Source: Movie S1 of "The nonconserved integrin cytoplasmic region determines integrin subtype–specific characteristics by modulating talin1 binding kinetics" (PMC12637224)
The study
The authors ask how talin1, an adapter that links integrin tails to the actin cytoskeleton, binds different integrins in living lymphocytes, using single-molecule imaging, engineered integrins and adhesion assays.

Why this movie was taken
It shows the raw single-molecule data for primary T cells. CD3+ T cells come from HaloTag-talin1 knock-in mice, so endogenous talin1 carries HaloTag; it is sparsely labelled with SaraFluor 650T ligand and imaged by total internal reflection microscopy near the contact surface. Bright spots are talin1; the arrow marks one example. Three labelled panels, left to right: ICAM1 coating (ligand of the integrin LFA1) with PMA; MAdCAM1 coating (ligand of α4/β7 integrin) with PMA; and poly-L-lysine (PLL), the integrin ligand-free control. PMA stimulates inside-out integrin signalling. Greyscale. Clock at lower right in min:s, 00:00 to 01:39.2 s apart (inferred). No scale bar.

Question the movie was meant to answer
How often do talin1 spots appear, and how long do they last, on each of the three surfaces?

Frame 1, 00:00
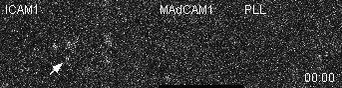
Talin1 is the cytoplasmic adapter that lets a T cell turn its integrins into working anchors. From other work, its head binds the integrin β tail and helps switch the receptor to high affinity, while its rod binds actin and carries force. In resting cells much of the talin1 is autoinhibited in the cytosol. PMA mimics diacylglycerol, activating protein kinase C and, through Rap1 signalling, promoting talin1 recruitment to the membrane. LFA1 (β2 tail) can then grip ICAM1, and α4β7 can grip MAdCAM1. Poly-L-lysine holds cells by charge, so it shows how talin1 behaves without integrin ligand.

Because the endogenous talin1 is sparsely labelled, a molecule held at the contact membrane should appear as a spot, whereas one diffusing freely should blur into background. Spot frequency therefore reports recruitment, and spot duration reports how long talin1 stays held, with bleaching setting an upper limit.

At the start, talin1 is probably already engaged at the ICAM1 contact, where several faint local signals rise above the noise, including near the arrow. The MAdCAM1 and PLL contacts show at most a weak candidate or two. One noisy frame cannot establish binding, lifetime or a difference between ligands, and the cell outlines are not visible.

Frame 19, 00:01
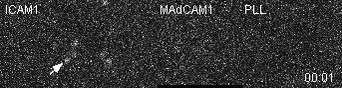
Some talin1 molecules at the ICAM1 contact stay held for about a second, long enough to argue against free cytosolic diffusion. The arrowed talin1 recurs at nearly the same place throughout, with one dim moment before it returns. That dimming is within the noise, so it need not mean unbinding. This persistence supports the earlier reading of engagement, probably through the LFA1 β2 tail and perhaps steadied by actin, although the movie shows neither partner.

The population is not static. One signal on the far side of the contact from the arrow fades early, while another below it becomes clearer. Talin1 release and new capture could explain this, as could bleaching, movement of a single molecule or a change in membrane height.

On MAdCAM1, a faint mid-interval candidate is gone by the end, consistent with brief capture but close to the noise. PLL shows no convincing lasting talin1 spot. One second is too short to compare lifetimes.

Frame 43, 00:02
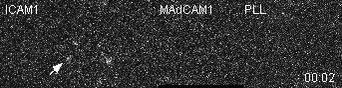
Talin1 at the ICAM1 contact remains held at several fixed places for another second, while some molecules leave. The arrowed talin1 keeps its position, and so does its neighbour just above it. Such confinement for over two seconds fits attachment to a nearly immobile partner, probably ligand-bound LFA1, with actin perhaps reinforcing the link. By contrast, another talin1 above the arrow, seen from the start, vanishes abruptly at about 00:02. Release or dye bleaching would look the same, but loss of this one alone argues against the membrane lifting.

On the far side of the contact, talin1 is held throughout and its signal roughly doubles for about half a second at the end. A second labelled talin1 briefly sharing the site could explain this, as could a small change in height. Lower in the contact, a new talin1 candidate appears.

On MAdCAM1, a weak talin1 signal near the lower edge of the view has recurred at one place since the start, possibly an α4β7 engagement that is still close to the noise. PLL shows no talin1 that clearly persists.

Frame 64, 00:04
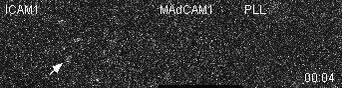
The ICAM1 contact keeps holding talin1, and the arrowed site has now been occupied for about four seconds. Its neighbour just above also persists but creeps a little away from the arrow, less than one spot width. A nearly immobile anchor, probably integrin bound to ICAM1, still fits, although some sites may be pulled slowly, perhaps by actin.

Talin1 on the far side stays held through the interval. Lower in the contact, talin1 now recurs at one spot often enough to be an engagement of more than a second. New talin1 also settles beside the arrow, on its outer side, and another higher up becomes clear by the end. As these arrive, a molecule held at the upper edge since the start is lost in a single step at 00:04. Recruitment and loss are therefore going on side by side.

Both other surfaces also hold talin1. On MAdCAM1, the weak talin1 near the lower edge is now steadier, consistent with a lasting α4β7 engagement. On PLL, a faint talin1 appears at about 00:03 and keeps one position, so talin1 can be held for a second without integrin ligand, perhaps by lipids or unliganded integrin.

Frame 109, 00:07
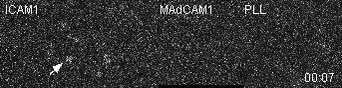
Talin1 is held for several seconds at many ICAM1 sites at once, and the arrowed site has now been occupied without a break for about seven. The neighbour above it, the talin1 beside the arrow, the one higher up and the one low in the contact all persist too. On the far side, talin1 dips once for a fraction of a second around 00:05 but otherwise stays, next to a second, weaker site. Six or seven sites filled together, most without visible turnover, fits talin1 locked onto LFA1 bound to ICAM1. In lymphoid cells carrying LFA1, high-affinity talin1 binding to the β2 tail lasts about 20 s on average and needs ICAM1 and an actomyosin link [PMC9179313].

On MAdCAM1, the talin1 near the lower edge stays at one place for the whole interval, now about seven seconds, so α4β7 probably also retains talin1, at fewer sites.

On PLL, the faint talin1 that appeared at 00:03 stays put until between 00:06 and 00:07, some three and a half seconds. Another candidate close by at 00:07 may be the same molecule after a short move. Ligand-free retention is thus rare here but not absent.

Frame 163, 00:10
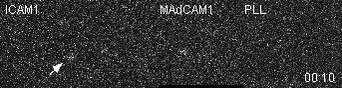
Some talin1 leaves the ICAM1 contact while most stays, and the arrowed site reaches a hold of nearly eleven seconds. Its neighbour above is lost in one step at about 00:08, and the talin1 beside the arrow creeps toward the arrowed site before fading by about 00:09. The talin1 higher up, both far-side sites and the one low in the contact remain occupied. Such single losses suggest that talin1 molecules leave or bleach independently. The arrowed talin1 itself begins to shift away from the arrow from about 00:08, without dimming, so its anchor may be sliding slowly, perhaps under actin pull.

On MAdCAM1, one engagement ends as others start. The talin1 near the lower edge is lost at about 00:10 after roughly ten seconds, which is long enough to suggest stable α4β7 binding. Higher in the contact, talin1 visits for about half a second at 00:09. After a gap of nearly a second, a stronger one appears slightly lower. These may be two captures, or one molecule that let go and rebound nearby.

On PLL, the faint candidate of 00:07 is gone by 00:08, with no lasting successor.

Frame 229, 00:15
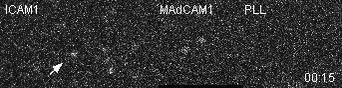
MAdCAM1 now clearly holds talin1: the molecule that arrived just before 00:11 stays at one place without a break through 00:15, and a second one settles higher in the contact from about 00:13. Two sites held together for seconds fits α4β7 bound to its ligand, though the integrin is unseen.

At the ICAM1 contact, the arrowed site is occupied for about fifteen seconds, and its signal keeps its strength while it slides away from the arrow by about one spot width between roughly 00:09 and 00:13, then stops. The talin1 low in the contact also slides, up toward the arrowed group, before it is lost at about 00:14. The main far-side talin1 does not move, so the whole cell is not drifting. Slow actin pulling on some talin1-linked integrins but not others would explain this, although local membrane creep could too. The weaker far-side site next to it empties at about 00:14, as talin1 appears farther out in the contact.

PLL shows at most a weak candidate near its lower edge around 00:11 and no talin1 that stays put.

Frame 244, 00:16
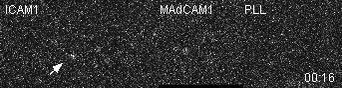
Talin1 molecules at the ICAM1 contact turn over independently. The arrowed site stays occupied, now for about sixteen seconds, and keeps the position it reached at 00:13, so its earlier displacement was a real shift of the held talin1 rather than momentary wobble. Low on the far side, a talin1 visits for little more than half a second and vanishes, by release, bleaching or blinking. The talin1 high in the contact, held for about twelve seconds, is lost just before 00:16. Meanwhile a new talin1 settles between the arrowed site and the far side from about 00:15, and another stays farther out. Loss at some sites during arrival at others argues against the whole contact lifting.

MAdCAM1 holds talin1 at two sites. The molecule that arrived before 00:11 is steady, consistent with α4β7 engagement, whereas its upper neighbour brightens at 00:15 and then falls to a faint signal that does not quite disappear. A partly dark dye, or talin1 held slightly deeper, could explain that.

On PLL, a compact talin1 appears at about 00:15 and stays at one place for the rest of the interval, so it has been retained for about a second without integrin ligand, perhaps by lipids or unliganded integrin.

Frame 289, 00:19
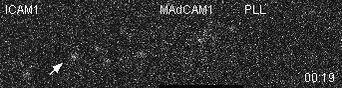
The ICAM1 contact gains talin1, because new molecules settle at new sites while old ones remain. The arrowed site has been filled for about nineteen seconds with no loss of signal, and the far-side talin1 present since the start is still there. The one that settled between them at 00:15 persists. Farther out, one talin1 arrives just after 00:16 and another at about 00:17, and both stay. Five or six sites held together suggest that LFA1 is still engaging ICAM1 and capturing labelled talin1 from the cytosol. A candidate low in the contact at 00:19 is only momentary.

At the MAdCAM1 contact, the molecule that arrived just before 00:11 is lost in one step soon after 00:16, giving a stay of about six seconds. Its upper neighbour, in place since about 00:13, remains and strengthens toward 00:19. The two overlapped, so they are separate engagements, probably by different α4β7 molecules. A weak signal near the lost site around 00:17 to 00:18 could be a brief recapture.

On PLL, the talin1 that appeared at 00:15 is lost at about 00:17, a stay of some two seconds.

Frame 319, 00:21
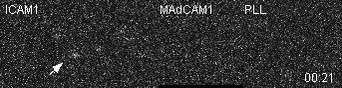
At the MAdCAM1 contact the last held talin1 is lost, while the ICAM1 contact keeps about six sites filled. The upper MAdCAM1 talin1, present since about 00:13, is strongest around 00:19 and disappears at 00:20, a stay of roughly seven seconds. A second talin1 appears beside it for only about half a second at the end. Release from α4β7 is plausible, but bleaching or a dark state would look the same.

At the ICAM1 contact, the arrowed site has been occupied for about twenty-one seconds. The talin1 between it and the far side, the far-side talin1 and the two farther out all persist, and one more settles high in the outer part at about 00:19. So many simultaneous stays next to an emptying MAdCAM1 contact suggest that LFA1 on ICAM1 is retaining more talin1 here, although one cell per surface cannot establish a general difference.

The candidate low in the ICAM1 contact at 00:19 was at most a momentary visit. PLL retains no convincing talin1.

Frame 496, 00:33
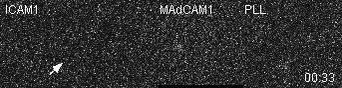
The ICAM1 contact loses its held talin1 one site after another until only the arrowed one remains. The far-side talin1 goes at 00:24 after a full twenty-four seconds. The outer one that arrived after 00:16 goes at 00:28, the one nearer the arrow at 00:29 and another outer one near 00:31, after about twelve to fourteen seconds each. A talin1 high in the outer part shifts twice in short jumps before it is lost at about 00:32. It could have let go and rebound to nearby LFA1. Losses spread over eight seconds fit independent release or bleaching better than the membrane lifting.

The arrowed signal drops abruptly to about half at 00:22, while the others stay unchanged. It then remains at that level through 00:33. The simplest reading is that two labelled talin1 molecules shared this site and one left or bleached. Talin is known to form homodimers [PMC3319578], but two integrins in one cluster would look the same.

MAdCAM1 captures talin1 again at 00:32, probably through α4β7, and the signal jumps a short way at 00:33. A talin1 also appears on PLL just before 00:33.

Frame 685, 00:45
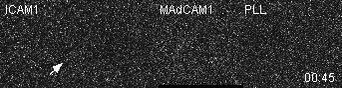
The long engagement at the arrowed ICAM1 site ends. The remaining labelled talin1 there stays visible until about 00:39 to 00:40 and then vanishes, so the site was occupied for nearly forty seconds, the second molecule outlasting the first by some seventeen. By the end it lies more than two spot widths from where it began, with most of the displacement complete by 00:22 and slow creep afterwards. An anchor that moves this slowly fits integrin dragged weakly by actin, though membrane creep is possible. Elsewhere on ICAM1, a talin1 low in the contact drifts across it between about 00:36 and 00:39, and another settles nearby from 00:43 and is still held at 00:45.

On MAdCAM1, the talin1 caught at 00:32 is lost between 00:34 and 00:35, about two and a half seconds in all, counting its short jump. A momentary talin1 flashes at 00:41 and recurs at the same place around 00:45, possibly α4β7 capturing talin1 twice.

On PLL, the 00:33 talin1 lasts under a second, but a compact one lower down stays at one place from about 00:36 to 00:39. That is the clearest case yet of talin1 being retained for seconds without integrin ligand.

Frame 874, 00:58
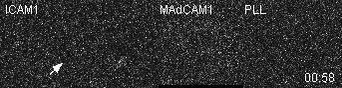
Talin1 keeps visiting all three contacts, mostly for a second or two. At the ICAM1 contact, the molecule that settled low down at 00:43 is lost just before 00:47, after nearly four seconds. Another is then held near the outer lower corner for a little over a second until 00:50, followed by one on the outer side for about as long. The strongest appears high in the contact at 00:51 and is lost before 00:53, a stay of just under two seconds. A far-side signal at 00:58 lasts only a fraction of a second, and the arrowed site stays empty. LFA1 probably still captures talin1, but few engagements now last. Late arrivals show that some labelled talin1 remains unbleached.

MAdCAM1 also captures talin1, for about half a second at 00:49 and about a second from 00:54, each at a new place, consistent with short α4β7 engagements.

On PLL, a strong talin1 signal at the outer edge at 00:48 lasts only a fraction of a second, and another candidate is present for under a second near 00:52. Talin1 can therefore reach the membrane without integrin ligand, perhaps through lipids or unliganded integrin, but is not held long in this interval.

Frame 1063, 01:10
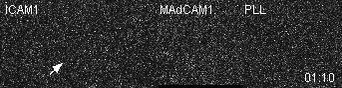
Talin1 retention is sparse, but ICAM1 still supports one longer hold. The far-side signal of 00:58 does not recur. A faint talin1 low in the contact lasts about a second and a half around 01:01, consistent with a brief capture by LFA1. Then, from about 01:07, a talin1 is held at the lower edge of the view for some four seconds, creeping slightly along the edge until it is weak at the end. Its slow movement resembles an anchored molecule rather than one diffusing freely. The arrowed site stays empty.

On MAdCAM1, a talin1 visits for only about half a second at 01:01, close to where an earlier one was held from 00:11 to 00:16, and nothing convincing follows. PLL shows no convincing talin1.

The fall in ICAM1 occupancy, complete by 00:40, has lasted some thirty seconds. Bleaching of the small labelled pool is probably a large part of it, since the diffuse signal of the contact had also declined during the first half-minute or so. Weaker LFA1 engagement or a change in membrane height could add to it, so this stretch says little about ligand differences.

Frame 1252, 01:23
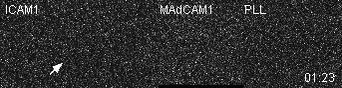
The MAdCAM1 contact still captures talin1 but does not keep it. From just before 01:14 a strong talin1 is held high in the contact at one place for nearly two seconds, then lost in one step, with a signal about as strong as two labelled molecules elsewhere in this contact. A weaker one appears lower down for about half a second at 01:16, and another only momentarily at 01:19. The separate places favour different α4β7 sites, although one molecule that let go and rebound is possible.

At the ICAM1 contact, a faint talin1 recurs at the lower edge from about 01:15 for some five seconds, so LFA1 probably still supports an occasional longer hold, near the noise in any single moment. No talin1 is convincingly held on the far side, and the arrowed site stays empty. PLL shows no convincing retention.

The clear MAdCAM1 arrival this late means some labelled talin1 is still available there. It does not show that α4β7 now recruits more talin1 than LFA1, because each contact may have bleached to a different extent.

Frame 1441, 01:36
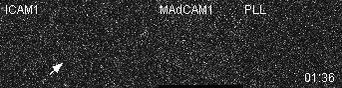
Talin1 is again being captured and held at the ICAM1 contact. A faint talin1 near the outer edge behind the arrow is held for about two seconds around 01:28. Three more then arrive within two seconds of each other. One is held high in the contact from about 01:31 to 01:34. One settles low, below the arrowed site, from about 01:33, and one sits on the far side from just after 01:33; both are still in place at 01:36, so they have been held for two to three seconds. A signal above the arrowed site at 01:33 is only momentary. These separate arrivals weaken bleaching or membrane lifting as a full explanation for the earlier quiet. Diffusing labelled talin1 probably still reaches the membrane and finds LFA1, although dark dyes could also have recovered. The arrowed site stays empty.

MAdCAM1 holds a talin1 for just under a second at about 01:26, close to the place occupied from 00:11 to 00:16, and a weak one recurs higher up from about 01:33 to 01:35. Both fit short α4β7 engagements. PLL shows no convincing talin1.

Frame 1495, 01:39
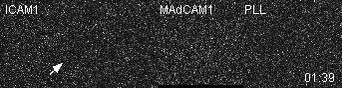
The last visible talin1 engagements end on both ligand surfaces. At the ICAM1 contact, the far-side talin1 stays at nearly the same place, creeping slightly, and is lost between 01:38 and 01:39, so LFA1 may have held it for about five seconds. The talin1 low in the contact, below the arrowed site, also persists and is lost at about the same time, after some six seconds. Two losses so close together could be coincidence, or a small change in membrane height. The arrowed site stays empty.

MAdCAM1 captures one more talin1, held at one place for just under a second from 01:37. This fits a brief stay on α4β7, with blinking or bleaching as alternatives to release. PLL shows only a weak candidate around 01:37 to 01:38, close to the noise.

Across the movie, talin1 is retained longest and at most sites on ICAM1, at fewer sites on MAdCAM1 for up to about ten seconds, and rarely on PLL, for up to about three and a half seconds. This supports ligand-dependent retention, but single contacts and bleaching prevent a firm ranking of the two integrins.

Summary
Talin1 couples integrin tails to actin. From other work, PMA promotes its recruitment through protein kinase C and Rap1, and ligand-bound integrin can then retain it. The sparse label shows individual talin1 molecules held at the contact membrane, but neither integrin nor actin.

At the ICAM1 contact, several sites were occupied from 00:00 and about five to eight were filled together for most of the first 28 seconds. Molecules arrived and left one by one. The arrowed site stayed filled until nearly 00:40, but its signal halved in one step at 00:22, so it probably held two labelled talin1 molecules. The other sites emptied one after another between 00:24 and 00:32. Occupancy then stayed sparse, with stays of about one to five seconds and a late cluster of arrivals from about 01:31 that ended before 01:39.

MAdCAM1 held talin1 at one to two sites until 00:20: near the lower edge for the first ten seconds, at another from just before 00:11 to 00:16, and at a third from 00:13 to 00:20. Shorter visits followed until 01:38. PLL held talin1 rarely, most clearly from 00:36 to 00:39. Retention probably reflects LFA1 or α4β7 engagement, while the late decline probably includes bleaching.

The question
The movie answers it partly. In the first 30 seconds, on average about six talin1 molecules were evident at once on ICAM1, under one on MAdCAM1 and about 0.3 on PLL. The ICAM1 view is about twice as large as the MAdCAM1 view, so per area the excess over MAdCAM1 is closer to four- or fivefold. On ICAM1, stays ran from under a second to 24 seconds, and to nearly 40 at the arrowed site, with a dozen or so of at least five seconds. On MAdCAM1, three stays lasted about six, seven and ten seconds and the rest under four. On PLL, a few lasted two to three and a half seconds and the others a second or less. After 00:40 all three were sparse.

This supports ligand-dependent retention, but not measured rates. There is one contact per surface, cell outlines are unseen, single moments are noisy, and blinking, bleaching and rebinding distort durations. The legend names PMA for both ligand surfaces but not for PLL, so absence of PMA could also contribute to the low PLL count.

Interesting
First, the arrowed signal fell to half at 00:22 while other sites were unchanged, then to nothing near 00:40. Two labelled talin1 molecules at one site would explain this, either as a talin homodimer, known from other work [PMC3319578], or on neighbouring LFA1 molecules. Confidence is moderate, because a dye entering a dimmer state could mimic it. Two-colour talin1 labelling, with a dimerisation mutant, would test it.

Second, some held talin1 moved slowly: the arrowed one slid about one spot width between 00:09 and 00:13 and more than two by 00:39, and a lower one moved toward the same group before 00:14, while the main far-side one stayed fixed. Actin could be dragging some talin1-linked integrins and not others. T cell actin flow is known to slow when LFA1 engages immobile ICAM1 in primary cells [PMC5778112]. Confidence is moderate for the motion, low for the cause. Co-tracking talin1, LFA1 and actin, with and without actin or myosin inhibitors, would test it.

Third, PLL held talin1 for seconds at about 00:03, 00:15 and 00:36. Lipids or unliganded integrin might retain it. Confidence is moderate that talin1 was held, low for the partner. Integrin-binding and lipid-binding talin1 mutants, dye-only controls and PLL with PMA would separate these.

